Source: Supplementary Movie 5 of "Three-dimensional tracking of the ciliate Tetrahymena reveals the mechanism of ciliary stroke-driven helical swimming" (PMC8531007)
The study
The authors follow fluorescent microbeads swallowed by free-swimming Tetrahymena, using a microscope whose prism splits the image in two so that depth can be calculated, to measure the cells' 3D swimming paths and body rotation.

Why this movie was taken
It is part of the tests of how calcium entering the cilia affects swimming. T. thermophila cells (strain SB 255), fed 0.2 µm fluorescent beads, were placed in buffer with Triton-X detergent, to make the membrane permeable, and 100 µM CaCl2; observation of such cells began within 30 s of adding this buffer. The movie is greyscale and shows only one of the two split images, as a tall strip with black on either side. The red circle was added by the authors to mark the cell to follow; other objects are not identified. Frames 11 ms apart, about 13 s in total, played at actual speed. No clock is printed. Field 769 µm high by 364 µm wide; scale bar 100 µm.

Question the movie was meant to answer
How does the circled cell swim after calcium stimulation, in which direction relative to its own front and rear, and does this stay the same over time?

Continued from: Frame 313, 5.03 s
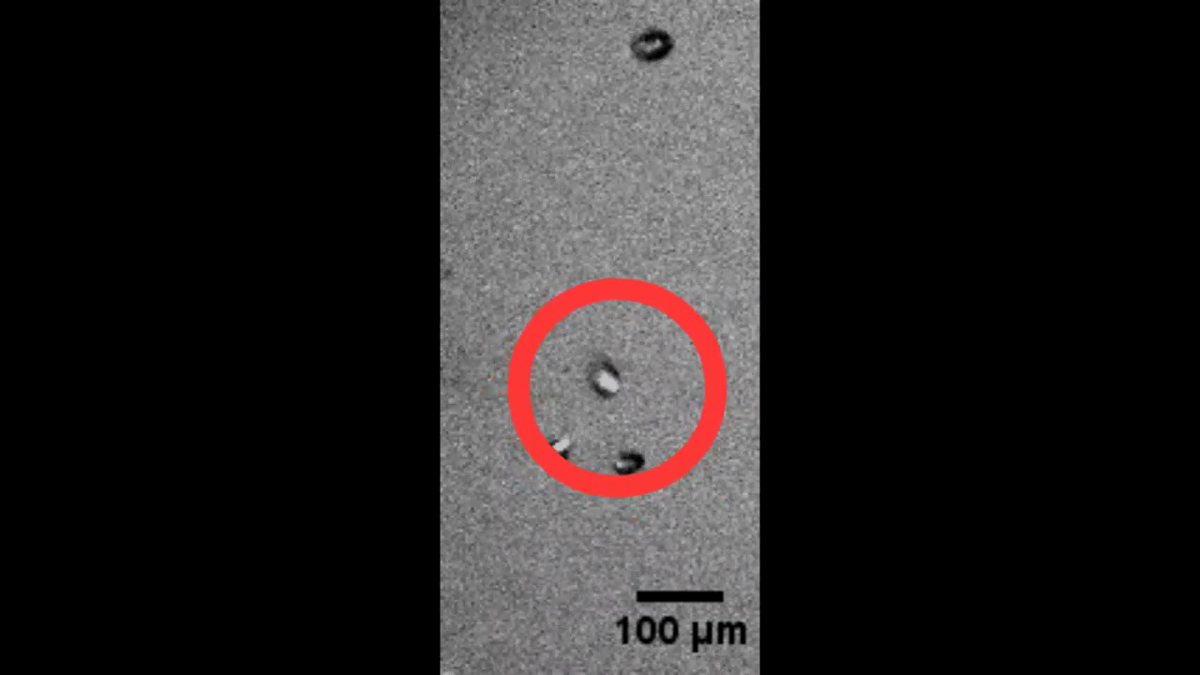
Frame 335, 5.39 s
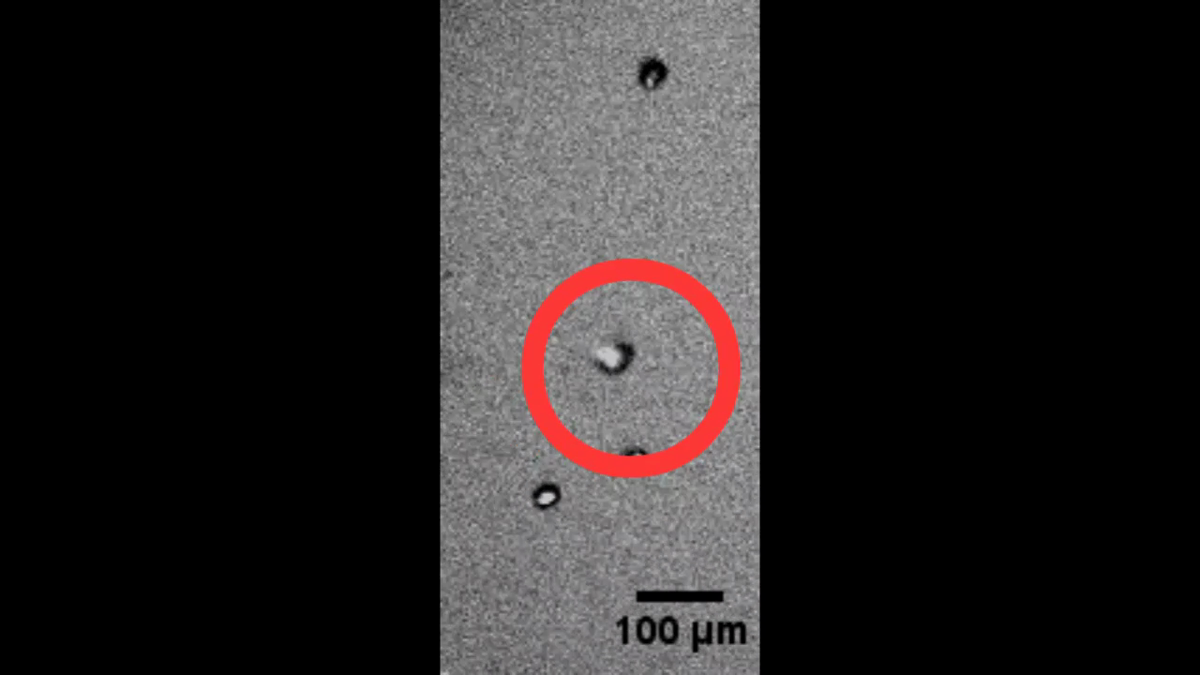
The circled cell continues forward round its helix-like path, with ciliary thrust still turning together with the body, but its advance is beginning to weaken. It moves along its own axis with the dark, tapered end ahead until about 5.15–5.21 s, at roughly 100 µm/s. It then falls to about 70 µm/s as its profile shortens and rounds by 5.32 s, and begins to edge rightward at 5.39 s with the darker side now to the right. The previous rightward veer began near 4.61 s, so the cycle stays close to 0.8 s; it has not slowed further, which gives no new sign of failing cilia. The dark, probable front end still leads, though the rounded view makes it harder to follow.

The pointed neighbour below and the farthest body, both probably cells, also slow as they turn end-on. This shared link between foreshortening and slowing favours travel through depth over bursts and pauses in beating, but a real loss of thrust in the circled cell could add to it.

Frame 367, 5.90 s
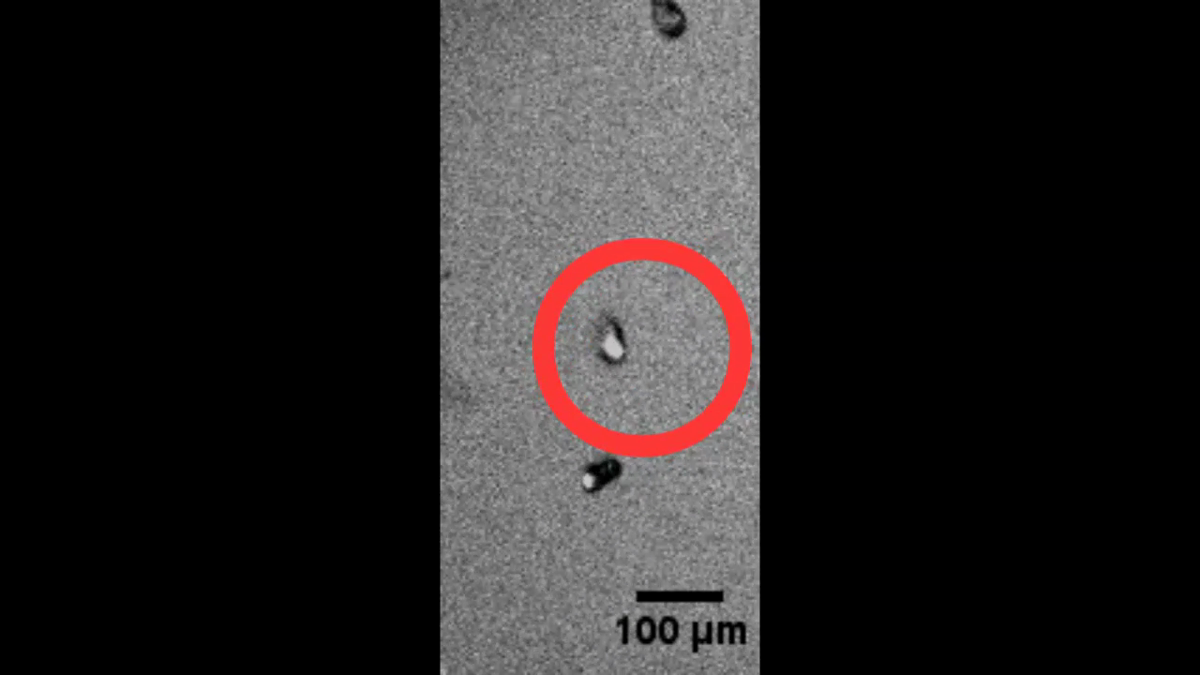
The circled cell's cilia keep turning it, but its forward thrust is failing: it gains about 20 µm net in 0.51 s. It edges about 10 µm rightward as its body opens crosswise at 5.47–5.56 s, foreshortens by 5.65 s, then swings its dark end upward, briefly reaching about 75 µm/s. The crosswise view returns about 0.7 s after the last one, so torque persists.

During that crosswise phase the body lies fully in profile yet advances at only about 40 µm/s, against 120–130 µm/s one cycle earlier. Between successive upright views it gains some 30 µm, half of what it gained in the cycle before. Travel through depth therefore does not explain the slowing; thrust itself has dropped. The dark, probable front end is still ahead, so the cell has not yet begun to back up. Power strokes turning away from the rear would produce such a loss, as would weaker beating, but the unchanged turning rate argues against simple exhaustion.

The pointed neighbour, probably a cell, opens from end-on and reaches roughly 170 µm/s dark end first, until its profile overlaps another's. They may lie at different depths, so contact cannot be inferred.

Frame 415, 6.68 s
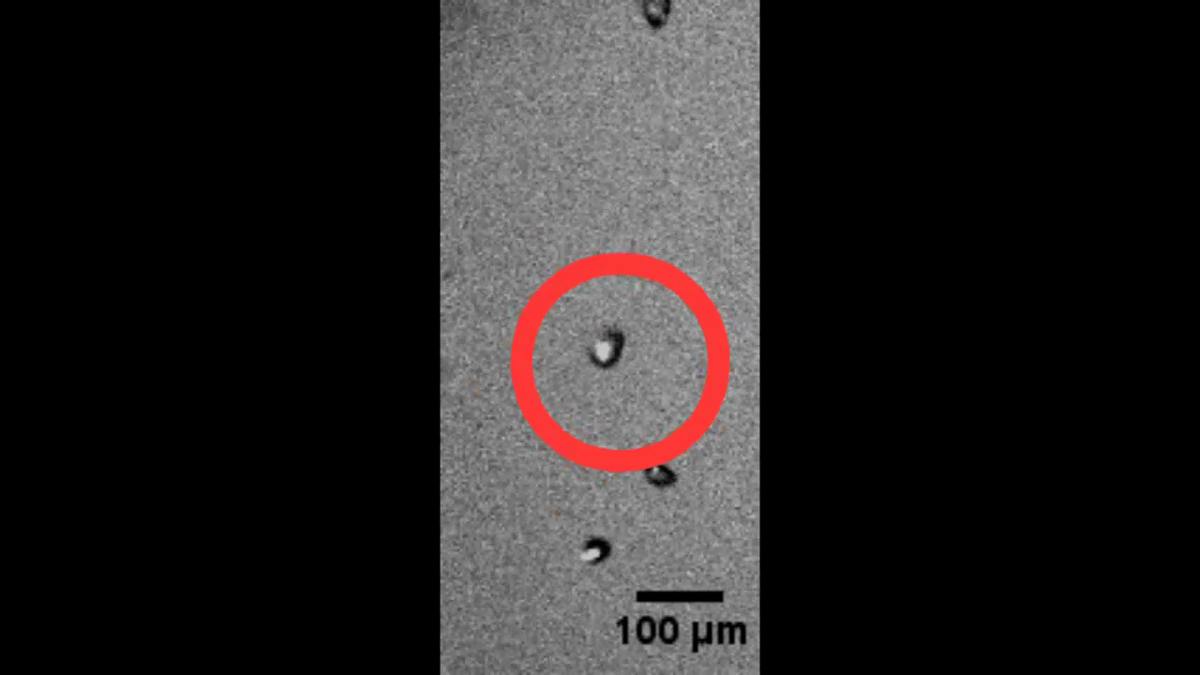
The circled cell's forward swimming stops and it starts to back up again: it completes a full cycle but nets only about 10 µm in 0.78 s, and that shift is toward its bright, probable rear end. Its dark end swings from upward to crosswise by 6.16 s, the profile foreshortens by 6.42 s, and the dark end points up again at 6.55 s. That 0.65 s cycle shows that torque persists, arguging against stopped cilia.

The bright end stays nearly in place, like a pivot, while the dark end traces a wide cone. In Paramecium near the calcium threshold for reversal, groups of cilia beating in opposed directions are thought to cancel the axial force while still turning the cell about a tilted axis (PMC9946239); the same may hold here, with the front swinging around the rear. From about 6.0 s both ends then creep down and left, at some 20 µm/s, away from the side where the dark end circles. Forward thrust has thus faded through zero into weak rearward travel, without any pause in turning.

The two overlapping neighbours, probably cells, separate at about 170 and 110 µm/s in directions unlike the circled cell's, so they had not stuck together and flow does not explain its drift.

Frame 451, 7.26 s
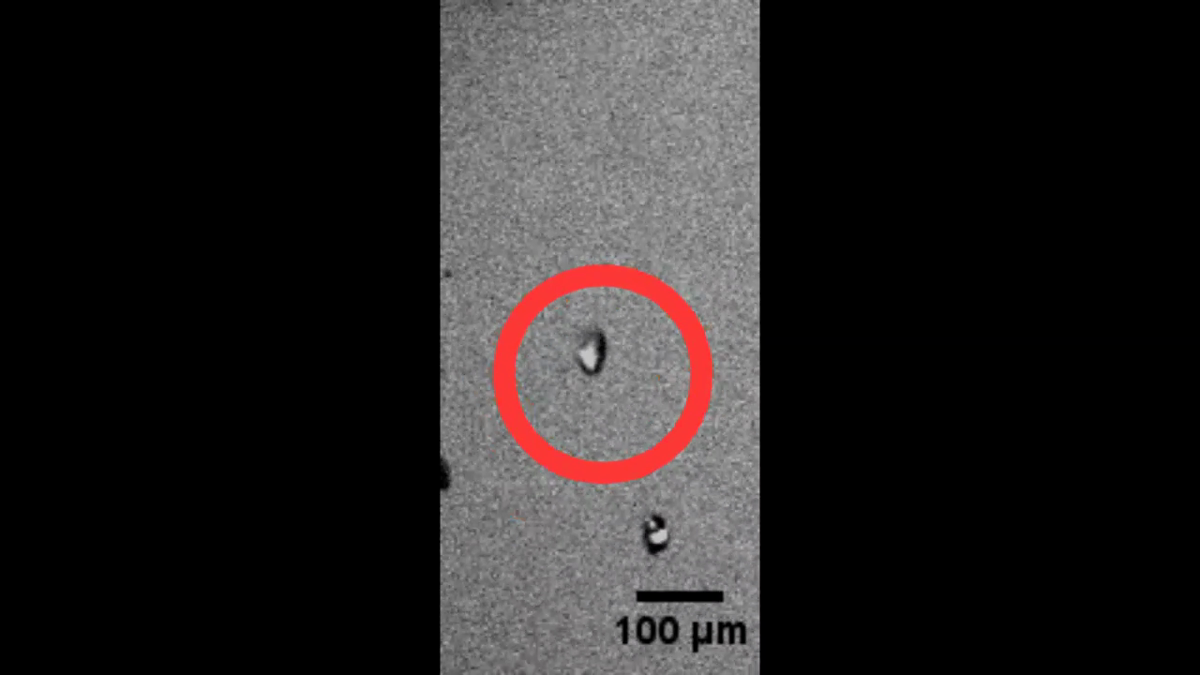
The circled cell makes another full turn, still spending most of its ciliary work on torque, but it is now clearly backing up, bright end first. Its dark end swings from upward to crosswise by 6.77–6.87 s, foreshortens at 6.97 s, and points up again by 7.16 s. The cycle is thus about 0.6 s, quicker than the 0.7–0.9 s of forward swimming and nearer the 0.5 s seen while the cell first backed up, with no sign of failing beat.

Between matching poses the body shifts about 15–20 µm, roughly 30 µm/s, away from the side where the dark end circles. Because both ends move that way, this is real displacement rather than only pivoting. It extends the creep seen one cycle earlier, so this is a second spell of slow backward swimming, at the same pace as the first. The long axis still swings in the same order, crosswise, end-on, up-left, upright, so the sense of turning has not reversed with the travel. The power strokes may have changed their forward or rearward component while keeping their sideways one.

The lower neighbour, probably a cell, travels the other way, dark end first at about 125 µm/s, and meets another in projection, so flow is not carrying the circled cell and strong forward propulsion persists elsewhere.

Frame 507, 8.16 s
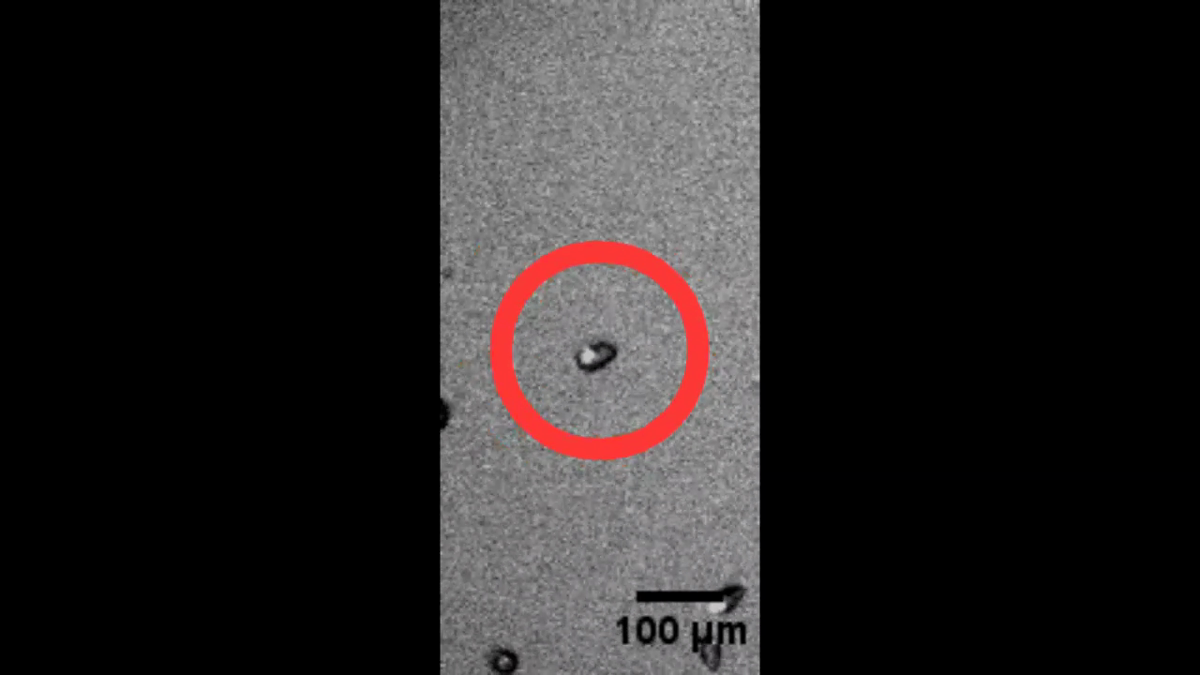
The circled cell's second backing up fades out and it turns almost on the spot, its cilia supplying steady torque with almost no net thrust. Its dark end swings from upward to crosswise by 7.40–7.56 s, foreshortens by about 7.65 s, points up again by 7.85–8.02 s and is nearly crosswise at 8.16 s. Matching poses recur after about 0.7 s, against 0.6 s last time, but within the range seen earlier, so failing cilia need not be the cause. The sense of turning is unchanged, suggesting the torque has kept its direction.

The bright-end-first drift continues weakly, at about 15 µm/s, until roughly 7.6 s and then ends; by 8.16 s the cell is edging back upward, so across the whole interval matching poses differ by 5 µm or less. The bright end stays within about 10 µm while the dark front sweeps its cone. Forward and backward thrust therefore seem nearly balanced, as they would be if only part of the cilia were reversed.

The lower neighbour, probably a cell, swims dark end first at about 140 µm/s, then curves away, so cells still differ.

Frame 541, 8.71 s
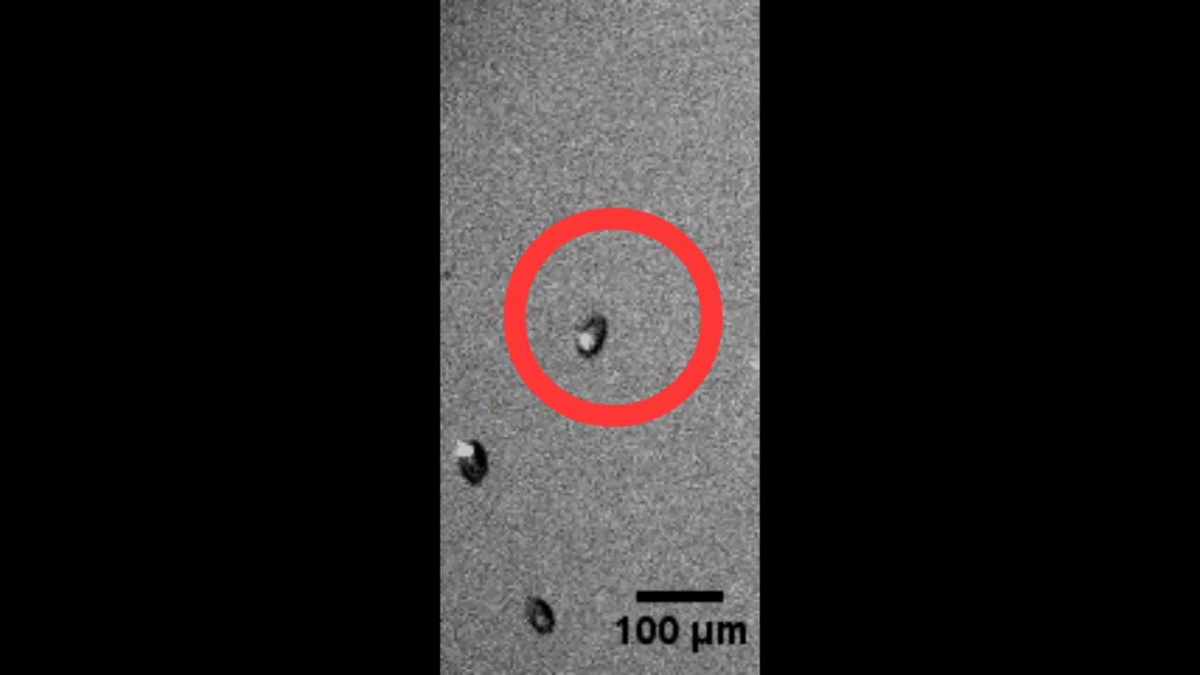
The circled cell's cilia again turn part of their torque into travel, and the cell resumes swimming forward. For the first 0.2 s it stays in place while its dark end swings toward or away from the viewer, giving a round, end-on profile by 8.34 s. The dark end then reappears pointing up and left, sweeps upright by 8.61 s and tilts right by 8.71 s, while the body advances about 20–25 µm at roughly 60 µm/s. The bright end follows by nearly as much, so this is real dark-end-first travel rather than pivoting.

The near-balance of thrust that followed the second backing up was therefore temporary. The sense of turning is unchanged and end-on views recur after about 0.7 s, so torque has not failed. Small shifts in power-stroke angle could tip the balance forward, perhaps as calcium in the cilia falls, but that is a guess.

A newly arrived neighbour, probably a cell, also leads with its dark end, at about 125 µm/s; the one below curves at 140–180 µm/s.

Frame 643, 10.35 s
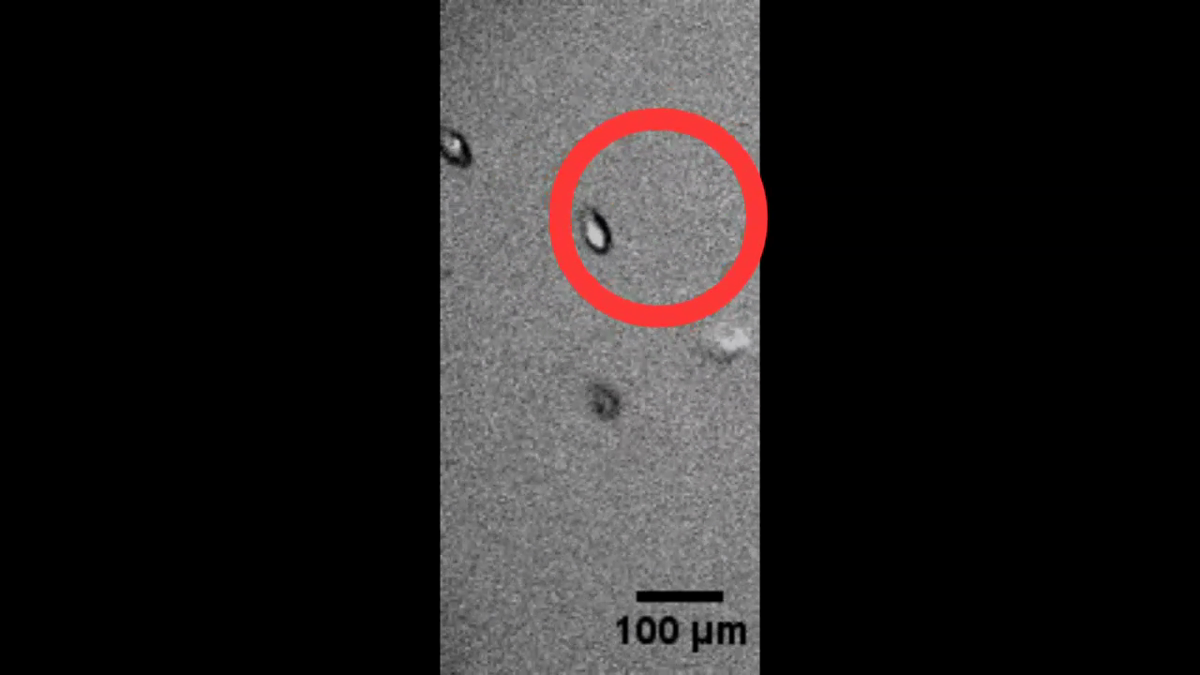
The circled cell's cilia now sustain forward propulsion while still turning it, so near-stationary wobbling gives way to helix-like swimming. The cell covers about 120 µm in 1.64 s, and its advance rises from some 45 µm/s averaged over the first turn to about 90 µm/s over the next. The dark tapered end swings from up-right through a near end-on view to up-left, and the path zigzags with it. Similar poses recur after about 0.8 s, then about 1.0 s, so turning slows as travel picks up, as in the first forward spell. By 10.35 s the body stays nearly upright and moves at about 145 µm/s, as fast as in that spell, so thrust may be better aligned with the helix axis. Permeabilisation has clearly not exhausted the beat, and two spells of backing up have not prevented full recovery of this cell's earlier pace.

The neighbour below, probably a cell, zigzags the same way at about 160 µm/s net, while another at the edge hardly progresses, which argues against bulk flow. The dark end keeps leading, so this is probably sustained forward swimming.

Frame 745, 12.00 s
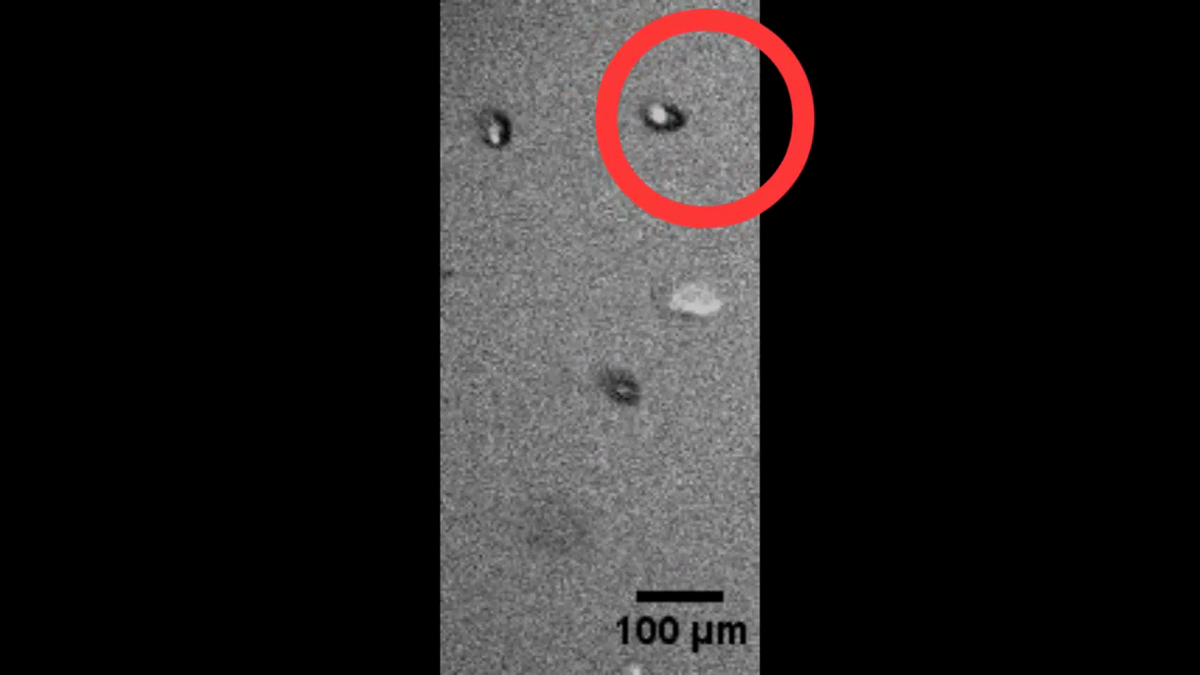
The circled cell's cilia keep driving it forward along the helix-like path it had resumed, so thrust has now lasted over 3 s. It covers about 150 µm net in 1.65 s, roughly 90 µm/s, close to its recent advance, so the faster movement at 10.35 s was a peak within the cycle rather than a lasting rise.

Turning has slowed further: three successive poses (up-left, up-right, crosswise) each recur after about 1.1 s. With similar forward speed, the cell gains about 95–100 µm per turn, a longer pitch. Less oblique power strokes could do this, but that is a guess. It slows to about 60 µm/s around 10.85–11.05 s as its profile shortens, probably partly travel through depth, then reaches about 140 µm/s as it lengthens.

The dark end leads throughout, so the second forward spell is holding with no further backing up. Two neighbours, probably cells, wobble with only about 25–50 µm net gain, so responses remain uneven.

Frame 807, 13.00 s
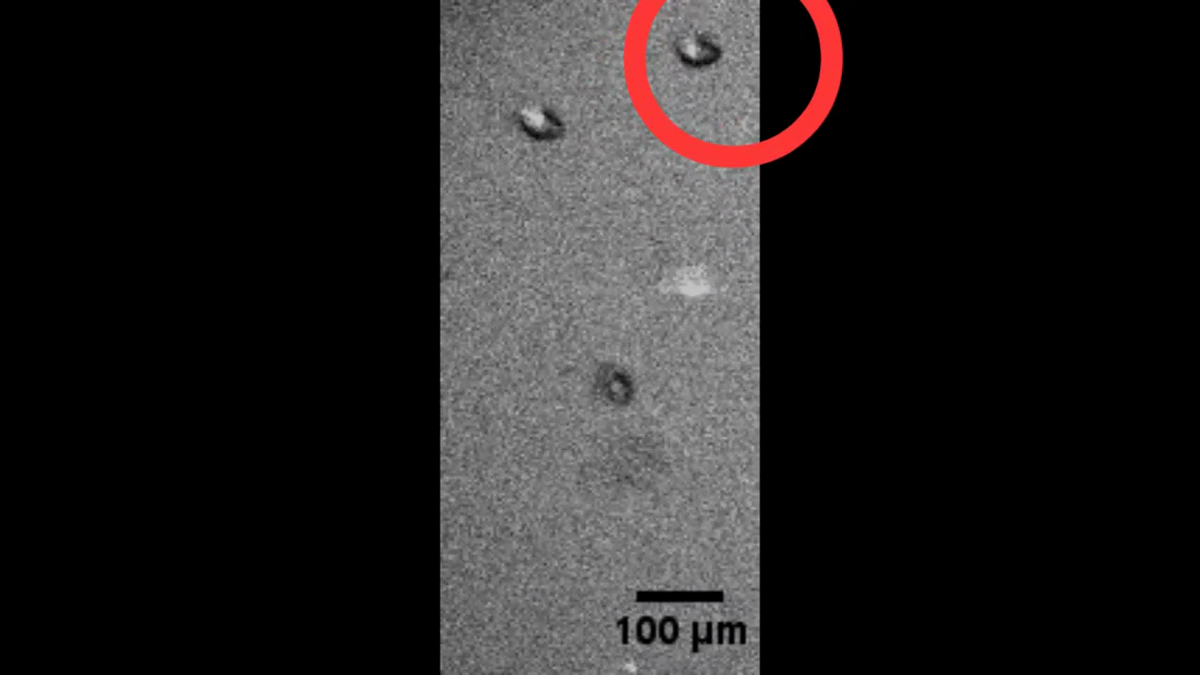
The circled cell's cilia sustain the same forward, helix-like swimming to the end: it completes another turn in about 1.0 s and gains some 85 µm, so both the slower turning and the longer pitch persist. Its body goes nearly end-on at 12.16 s while it creeps at about 60 µm/s, then moves at 115–135 µm/s as the dark end points up-left and sweeps upright, and slows slightly as that end comes back to crosswise. The dark end leads again, so swimming polarity has held for over 4 s.

The nearer neighbour, probably a cell, turns faster (about 0.65 s) but gains only some 50 µm, as the circled cell did when thrust was weak.

In Paramecium, calcium-driven reversal gives way to turning and then forward swimming as cilia revert at slightly different times (PMC9946239). The circled cell has run that sequence twice, from slow backing up through near-stationary turning to forward swimming. Its calcium response therefore looks repeatable rather than a single lasting reversal, though what set off the second round is not visible.

